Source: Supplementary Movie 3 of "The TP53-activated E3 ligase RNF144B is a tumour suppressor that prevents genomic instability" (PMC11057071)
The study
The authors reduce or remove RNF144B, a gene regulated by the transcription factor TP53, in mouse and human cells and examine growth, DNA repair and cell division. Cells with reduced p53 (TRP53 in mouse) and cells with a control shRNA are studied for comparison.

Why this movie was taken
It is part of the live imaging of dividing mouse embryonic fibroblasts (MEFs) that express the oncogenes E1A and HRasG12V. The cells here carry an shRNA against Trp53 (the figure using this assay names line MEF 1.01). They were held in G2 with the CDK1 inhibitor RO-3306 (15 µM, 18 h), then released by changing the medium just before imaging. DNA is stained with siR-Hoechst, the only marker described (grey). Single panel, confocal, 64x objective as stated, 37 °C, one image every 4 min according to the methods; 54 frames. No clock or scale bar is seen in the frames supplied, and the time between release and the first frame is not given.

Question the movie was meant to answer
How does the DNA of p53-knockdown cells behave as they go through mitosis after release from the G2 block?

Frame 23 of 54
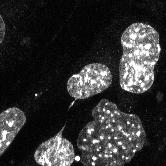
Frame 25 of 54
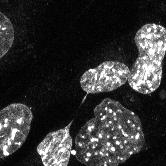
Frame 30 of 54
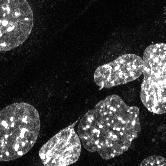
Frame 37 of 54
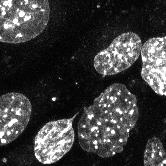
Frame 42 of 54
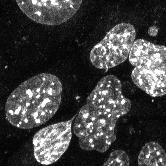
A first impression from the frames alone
One bridged sister keeps parallel chromatin strands while the other re-forms chromocentres. Frames: both daughters are similarly mottled at frames 19-21. The lower one becomes streaked along its tail axis from frames 22-25 and stays so to frame 54. The upper one has discrete clumps from about frame 30. The streaks cross the whole nucleus, not only the tail base. Inference: pull at a single point should be strongest near the tail, so nucleus-wide alignment suggests either load across the whole nucleus (bridge at one end, cytoskeletal anchorage at the other) or envelope grooves under actin cables. Sustained load may delay chromocentre clustering in early G1. Different focal heights could exaggerate the contrast.

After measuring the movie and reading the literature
One bridged daughter nucleus shows lengthwise DNA streaks
After one faulty division left two sister nuclei joined by a DNA thread, one sister's DNA became streaked lengthwise as the sisters moved apart and stayed so to the end of the movie, while the other sister's DNA looked clumped; the cause was not tested.

The cause could not be tested: there is no lamin or actin label, z-stack, tail cut or control-shRNA movie. What follows is one bridged division, with one more for comparison.

A cell with reduced p53 divides and leaves a DNA bridge between its daughters. One of the two, the lower, becomes streaked while the upper looks clumped. This is real. At frames 19-21 both are mottled. In a fixed circle inside each nucleus, texture alignment in the lower daughter rises from 0.12-0.14 to 0.51 at frame 24 and then stays near 0.45 to frame 54; the upper stays near 0.22. The streaks follow the tail and are as aligned at the far end as near the tail. Bright lumps in the lower daughter are longer and less round. Chromocentres were not counted.

The alignment appears as the sisters move from 52 to 83 pixels apart, which suggests a pull. Movie 4 gives a second bridged pair. Its lower-left daughter is teardrop-shaped and streaked, and loses alignment as it rounds. The upper-right one looks briefly streaked by eye, but the measurement does not clearly support this. Sustained streaks therefore occur in 2 of 4 bridged daughters measured.

Several measurements go against a simple pull. The upper sister shared the bridge and did not streak. In the lower one, alignment does not follow elongation. The Movie 4 daughter was already aligned at frames 17-21. The single unbridged daughter, in Movie 5, is unaligned at first but reaches 0.20-0.35 late, and other nuclei reach 0.50 in single frames. The thread fades by eye at about frames 28-30, yet streaks last to frame 54 while the tail remains. The upper daughter is also sharper, so focal height may enlarge the contrast. Aligned chromatin and envelope folds lined with DNA would look alike.

The source paper counts bridges, micronuclei and multipolar divisions; I found no mention of nuclear texture in the passages searched, in Fig. 5 or in Supplementary Fig. 6. The nearest paper I opened shows that human nuclei with intact bridges elongate along the bridge and carry Sun1, Sun2 and lamin A lines under LINC-dependent tension. Actomyosin force on interphase bridges is also known. The streaks are probably the DNA view of that response. What is left as new is the live contrast between two sisters and its persistence after the visible thread fades, in one mouse division.

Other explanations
1. Envelope folds or grooves under actin cables rather than aligned bulk chromatin: about 45%, overlapping with the best explanation. For: even alignment across the nucleus; published nuclear lines. Against: nothing here separates the two; no label.
2. Different focal height as main cause: about 20%, likely a contributor. For: B is crisper; no z-stack described. Against: A changes within 2-3 frames during separation and holds for 30; a streaked daughter also occurs in Movie 4.
3. Leftover parallel chromosome arms from anaphase: about 10% for A, higher for Movie 4. Against in A: mottled at f19-21. For in Movie 4: aligned by f17-21.
4. Load delays chromocentre clustering: about 12%. For: fewer round blobs in A. Against: chromocentre number not measured; clumps seen as lines would score the same; n = 1 cell.
5. Noise, compression or saturation: under 5%. Direction is stable and saturation overlaps between sisters.

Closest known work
Nearest: PMC12528419 (opened, passages read). Human cells with intact chromatin bridges have nuclei elongated parallel to the bridge, under LINC-dependent tension, with linear Sun1/Sun2/lamin A 'nuclear lines' and faint actin lines. Same: bridge-linked lines on a deformed nucleus. Left as new: the lines seen live in the DNA stain of a mouse cell, in one sister and not the other, lasting after the visible thread fades.
PMC7347108 (opened, passages read): actomyosin, partly through SUN1/2, breaks bridges in interphase. Same: interphase force on a bridge. Differs: bridge fate, not texture of the main nucleus.
PMC12376529 (nuclear wrinkling and chromatin in progeria), PMC13650492 (epithelial nuclear wrinkles), PMC5730574 (actin cap and nuclear shape in MEFs), PMC10322708 (bridge-linked transcription defects): search openings only, not opened.

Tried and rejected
- Whole-mask segmentation: A's masks are cut by the image edge in many frames and B's leak into its neighbour; fixed circular patches preferred.
- Automatic tracking of the Movie 5 daughter was lost after about f28; repeated with hand-read centres, checked in a picture.
- Bridge break time from a thread profile: no signal even when the thread is visible (11-15 vs background 8-9), then contaminated by the neighbour; rejected. Break time is by eye only.
- Tile-rotation null, one frame only: A f38 0.50 against 95th percentile 0.37.
- 'B is as streaked as A': rejected; B's weak alignment (about 0.22) runs mostly across its long axis.
- 'Bridging alone is sufficient': rejected by B.
- Aspect ratio as the driver in A: no correlation.
- 'Clearly streaked in both Movie 4 daughters', my first impression by eye: not upheld by measurement for the upper-right one.

